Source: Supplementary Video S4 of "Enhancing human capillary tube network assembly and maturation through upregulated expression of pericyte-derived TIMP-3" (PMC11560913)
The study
The authors grow human umbilical vein endothelial cells (ECs) in 3D collagen type I gels, alone or with human brain pericytes carrying a doxycycline-inducible transgene for the metalloproteinase inhibitor TIMP-3, in serum-free medium with defined factors, and examine how capillary-like tube networks assemble.

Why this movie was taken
It is one of two fields of the EC-only culture with doxycycline (1 µg/mL); the same culture without doxycycline is filmed separately. There are no pericytes and so no TIMP-3 transgene here. Single grey panel, transmitted light, no fluorescent marker, 10x objective, one image every 15 min. The culture is filmed from 72 to 120 h after set-up; the printed clock starts at 0 and appears to restart after 24 h, so the last reading, 21:15, is probably 45 h 15 min. Scale bar 100 µm.

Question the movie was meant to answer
How do EC structures behave over this period when doxycycline is present without pericytes?

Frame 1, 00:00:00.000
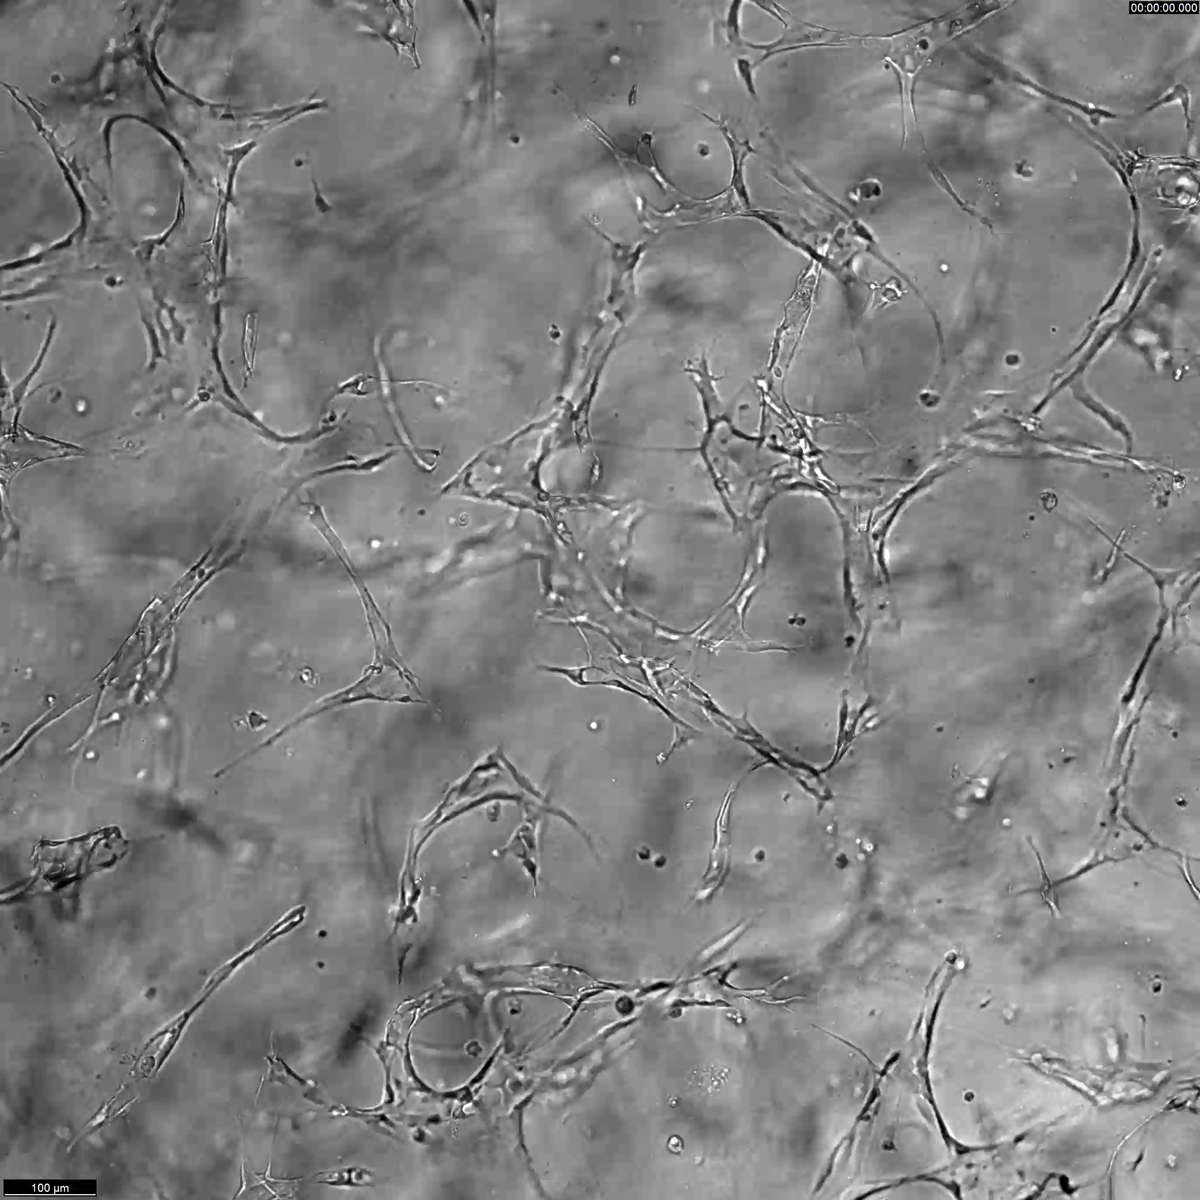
Human endothelial cells have by now, 72 h after set-up, built a partly connected capillary-like network in the collagen I gel. Chains of elongated cells join at branch points and close into loops, while other segments still stand alone. Several segments have two roughly parallel edges, which suggests a lumen, but without a marker or optical sections a tube is hard to tell from a solid cord. Many ends taper into fine forked processes, as expected of invading tip cells. Scattered small round bodies are probably dead cells or fragments, and blurred strands show that the network continues above and below the focal plane.

In related cultures, ECs grip collagen through integrins and use MT1-MMP to cut paths through it, leaving matrix-free tunnels in which they can later move and remodel; without pericytes, tubes grow wider and shorter over time, whereas recruited pericytes keep them narrow and help lay down basement membrane (PMC9441561). Pericytes are also thought to supply TIMP-3, which restrains proteolysis. Here the ECs have no such partner.

The culture therefore tests doxycycline itself. Tetracyclines can inhibit metalloproteinases at higher doses, and doxycycline at 1.6-6 µg/mL, only slightly above the dose here, reduced VEGF-driven network formation by bovine endothelial cells on Matrigel (PMC11994896). The drug must therefore be checked separately from the transgene it induces. The coming frames can show whether ECs keep extending, connecting and remodelling, or stall or regress; attributing any effect to doxycycline requires the drug-free movie.

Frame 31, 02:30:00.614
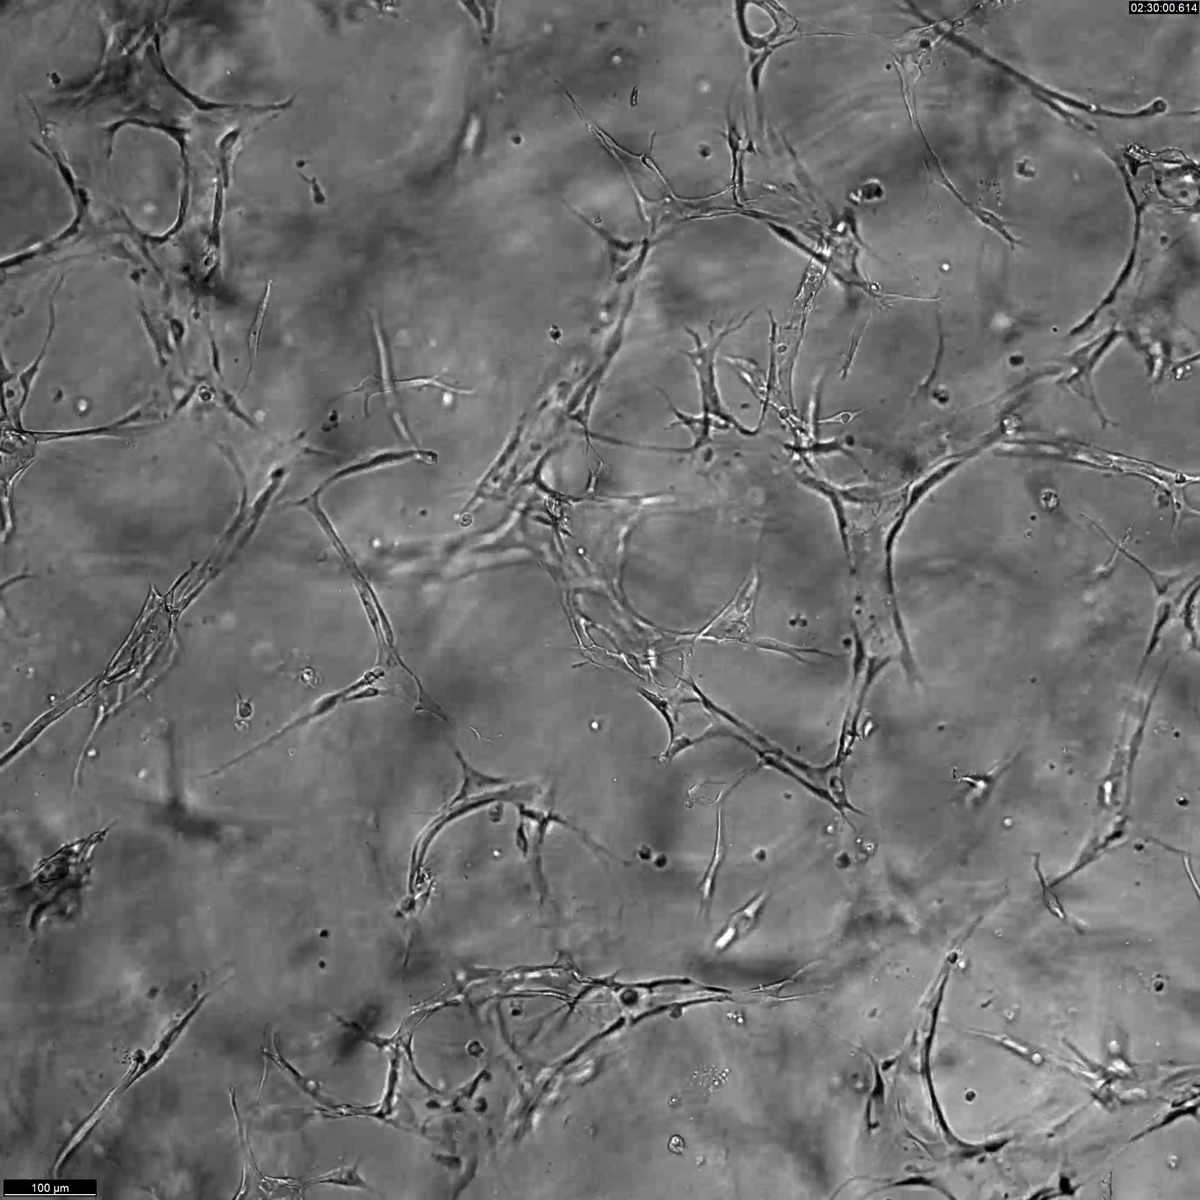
The ECs remain strongly motile and keep rewiring the network, making and losing links within 2.5 h. Left of centre, the free-standing three-armed segment lengthens a fine process towards the tip of the arched segment below, which shifts to meet it, so the two now nearly touch or have just joined. Near the left edge, another process lengthens towards the neighbouring strand. Late in the interval, a blunt-ended sprout at lower right sends out a thin new process.

Other links are lost: the long curved strand at upper left breaks up, leaving a separate forked cell, and one arm of the central loop thins as its cell draws into a triangle. The lone cord at lower left withdraws its upper end while its lower end advances, as a migrating cell would.

Probably, actin-driven protrusion and matrix proteolysis open paths while actomyosin contraction pulls in weakly held ends. With doxycycline present, invasion has clearly not stopped, though a partial effect cannot be excluded. Some apparent gaps may be cells leaving focus.

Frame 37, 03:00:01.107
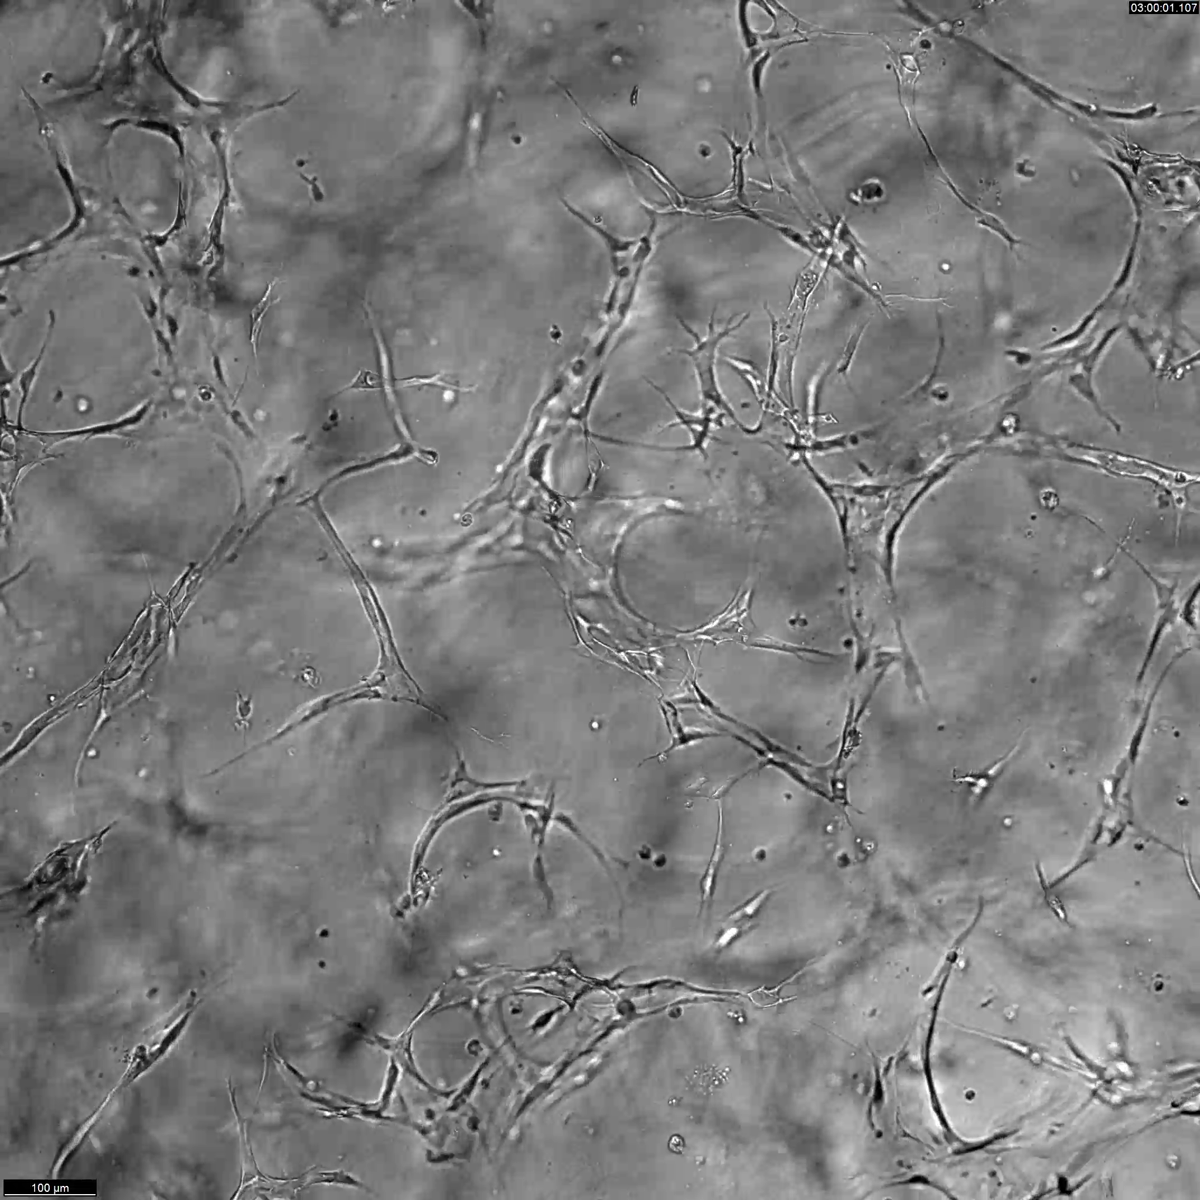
The ECs keep exploring over this half hour, with most tips changing shape and the main branches holding, so remodelling is concentrated at weakly anchored ends. At lower right, a cell in the bright cluster extends its long thin process to the curved cord, which it now reaches or overlaps. The sprout on the lower central network widens its forked end into a small looped, spiky tip, probably actin-driven probing of the collagen.

Other ends pull back. The cord entering from the left edge shortens into a thicker, blunt end, so the process I described there as lengthening seems not to have secured its link. A small cell near the right edge loses its trailing fine process. Retraction beside extension fits adhesions that either mature under tension or slip, though small depth shifts mimic both. The three-armed and arched segments still have no clear join. Motility under doxycycline therefore continues, without general regression.

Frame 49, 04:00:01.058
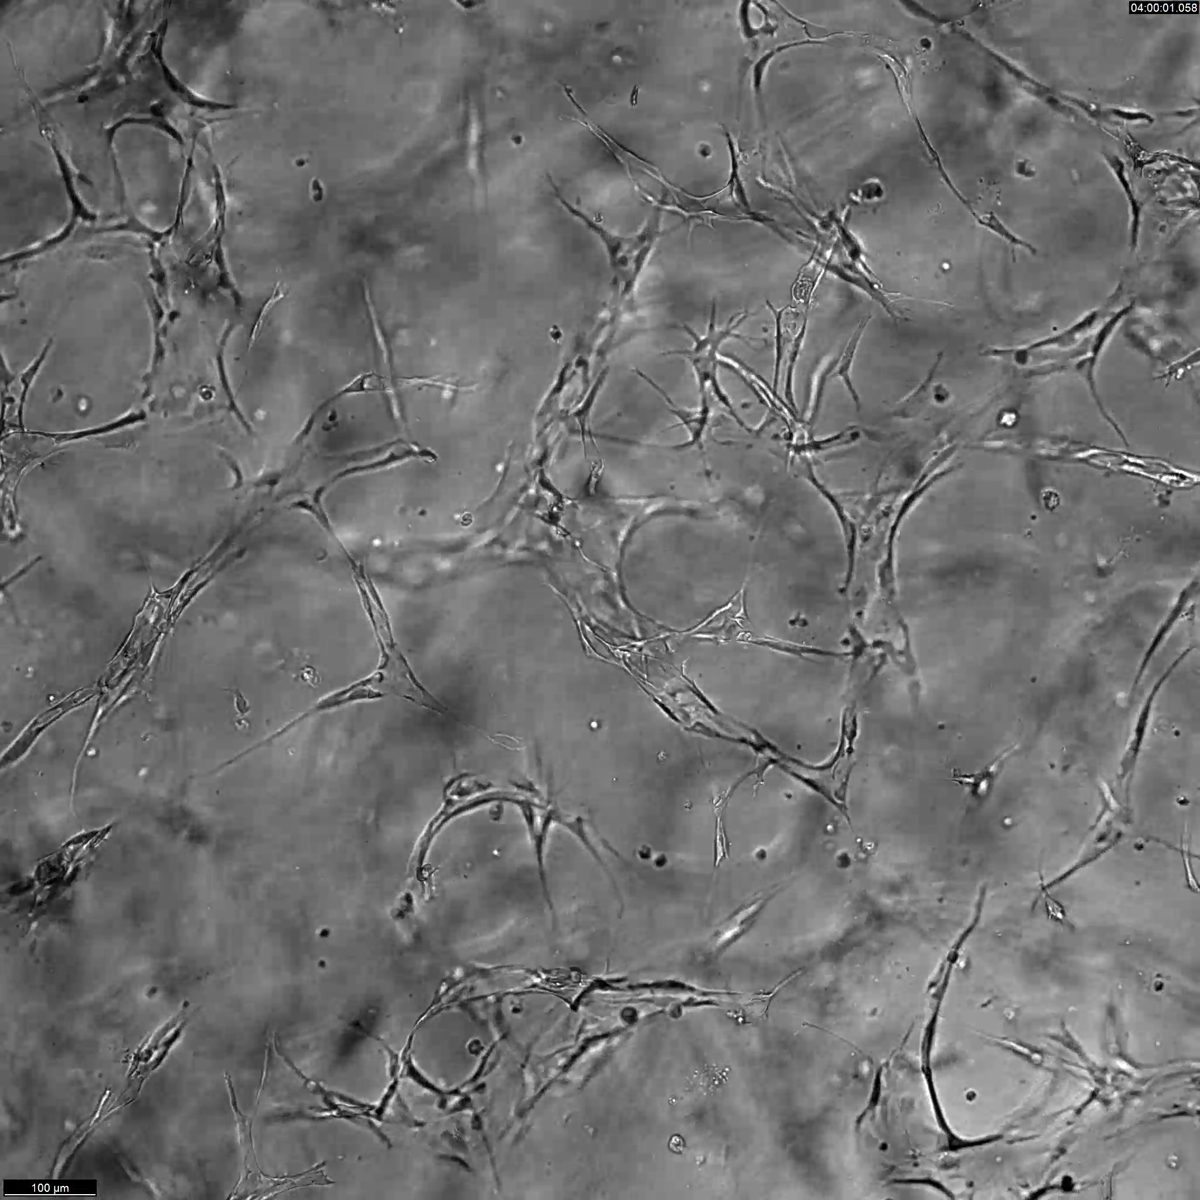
The ECs strengthen some contacts and abandon others, probably sorting links by adhesion and tension. The clearest gain is on the central network's lower side: the spiky, forked end of one segment first bunches up, then within the last half hour straightens into a smooth, broader bridge to the strand above. Spiky probing giving way to a two-edged segment suggests cells aligning and pulling taut after contact; whether a lumen runs through is unknown. Nearby, the central loop's pointed arm reaches the neighbouring vertical cord, possibly enclosing a new space.

The small cell hanging below this network draws in its lower end and shortens toward the cord. Elsewhere, the arched segment pulls its upward process into a compact loop, so the link towards the three-armed segment has not formed. At lower right, the process I described as reaching the curved cord has withdrawn, so that contact was transient or only overlap. The long curved strand at right now has a gap, from retraction or a focus shift. With doxycycline present, ECs can still build connections.

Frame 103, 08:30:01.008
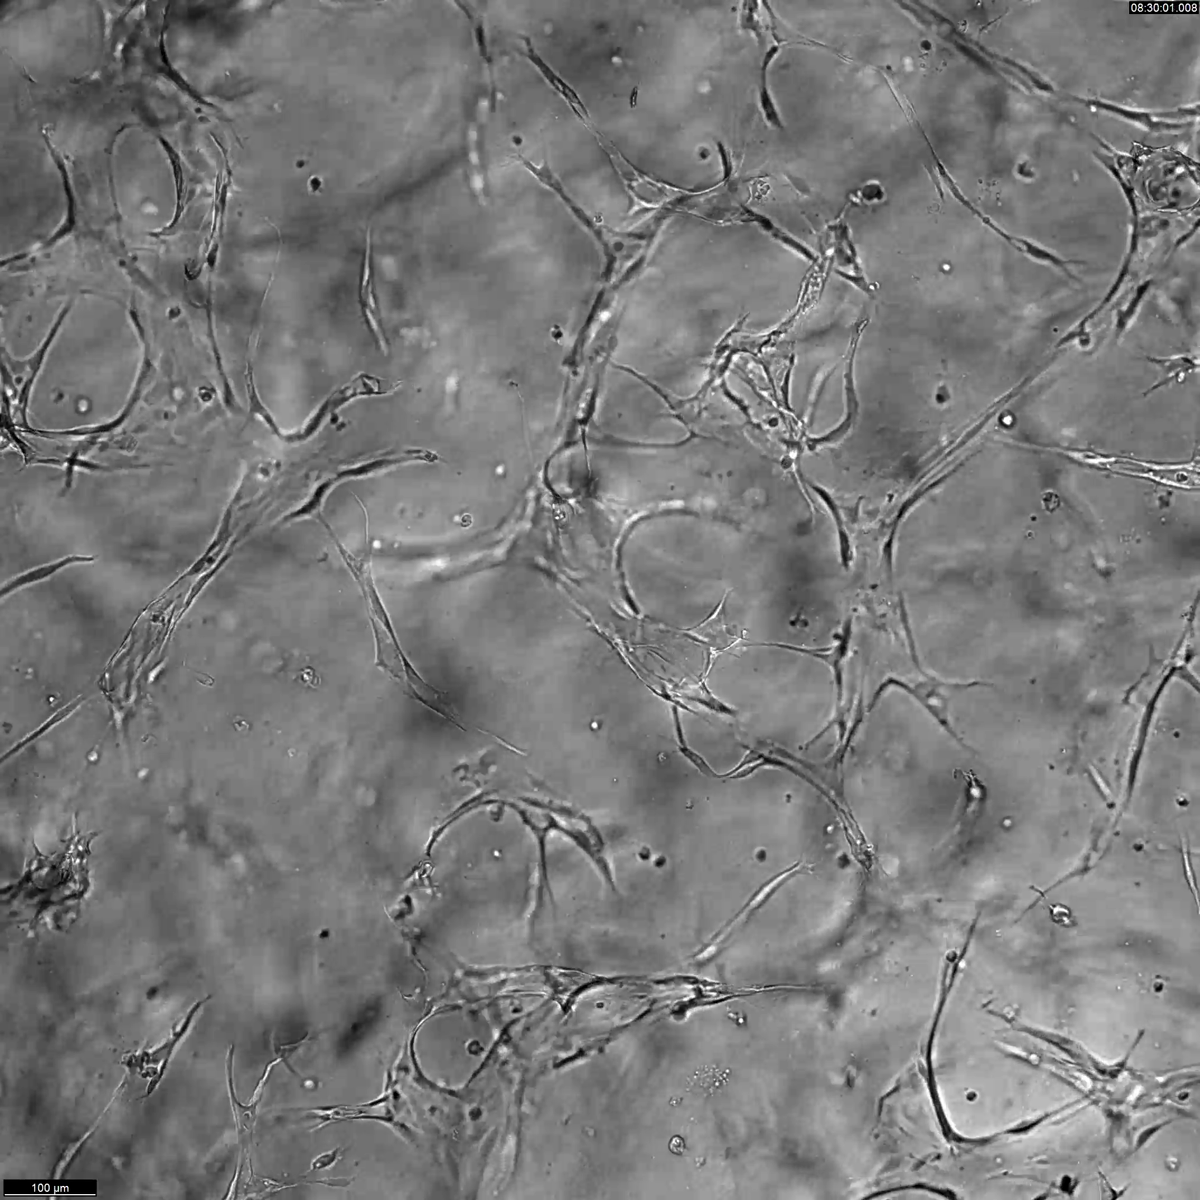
The ECs are consolidating some links into longer, straighter cords while giving up others, so the network changes layout without regressing. On the right, the many-armed cell aligns into a long, parallel-edged cord joining the central network to the upper-right cluster. A blurred strand already pointed this way, so movement into focus may contribute. On the left, cells draw the blunt cord and its neighbour into a smooth curve around a rounded space, as tension would.

Sprouting also continues: the central network's right side grows an arched, forked branch, and the lower network's forked tip becomes a long fine process. Elsewhere, the three-armed segment loses one arm and becomes a long spindle, probably polarising along its surviving adhesions.

The smooth bridge I described as strengthened did not last; its main strand has parted, leaving a thin, bent side process. Without pericytes, contacts still form under doxycycline, but even straightened ones can fail.

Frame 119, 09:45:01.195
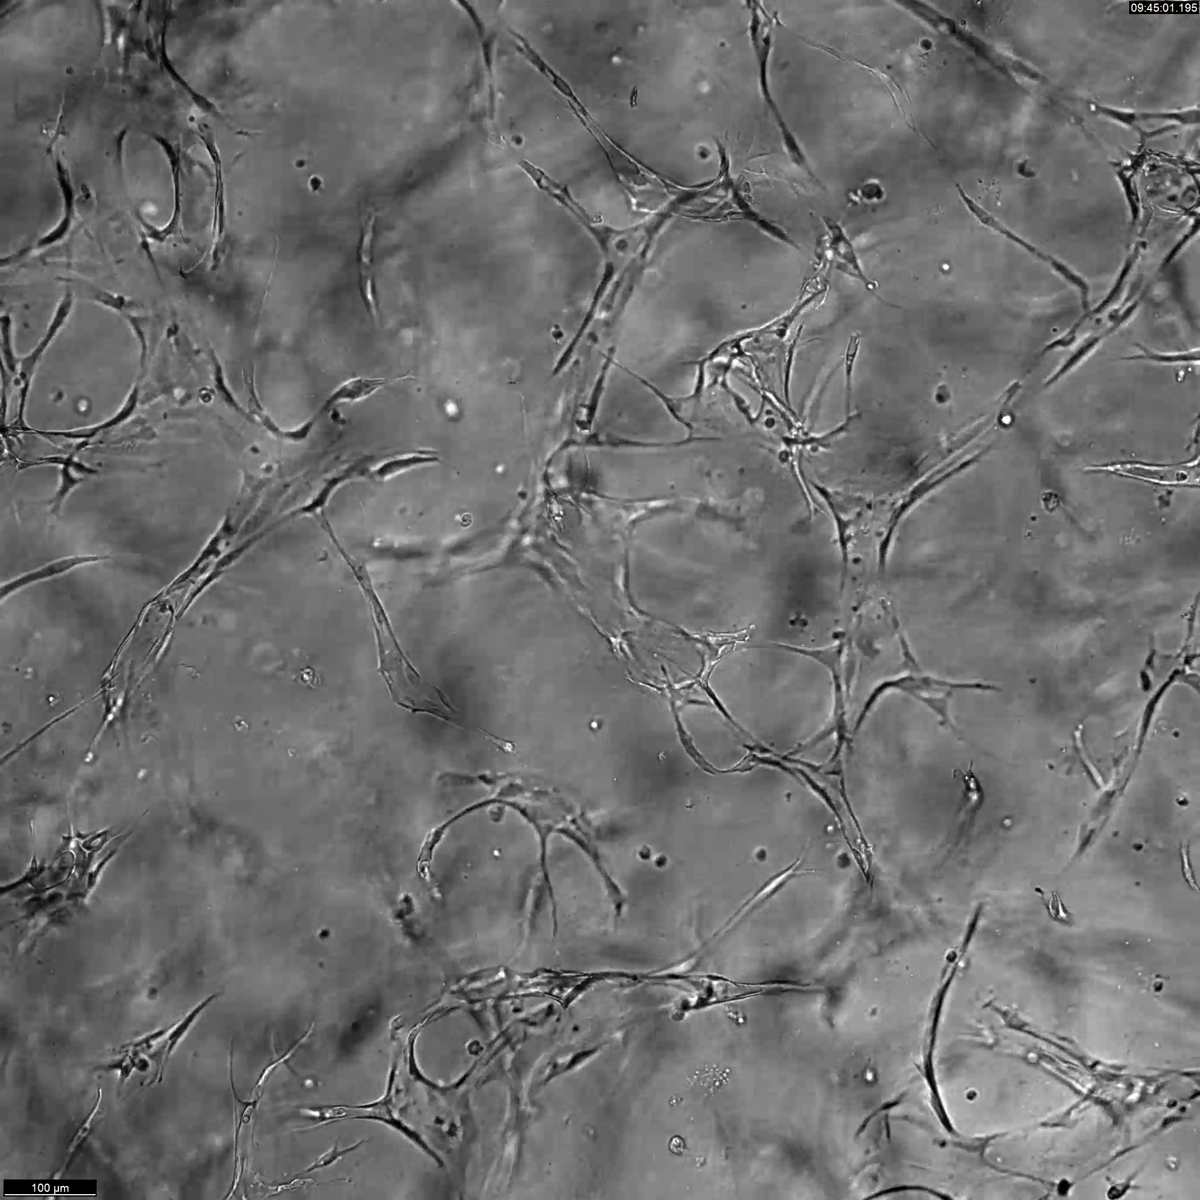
The ECs are repairing one gap while opening others, so connections can be remade as well as lost. On the central network's lower side, a stubby end now reaches the neighbouring strand, closing a small loop. The parting I described at this site was therefore temporary; the cells may have reused a path already cleared in the collagen, though tunnels are not visible here.

At upper right, the long thin strand has separated. Its lower cell shortens into a spindle and advances to touch or overlap the parallel-edged cord, while a cell at the top edge extends downward. This resembles directed migration, with protrusion ahead and release of weak adhesions behind. The curved cord at right gradually withdraws its lower tail yet grows a forked side process, and the small cell at lower left loses its link to the spindle below.

The thicker cords mostly hold. Under doxycycline, ECs still migrate and reconnect, with no general regression.

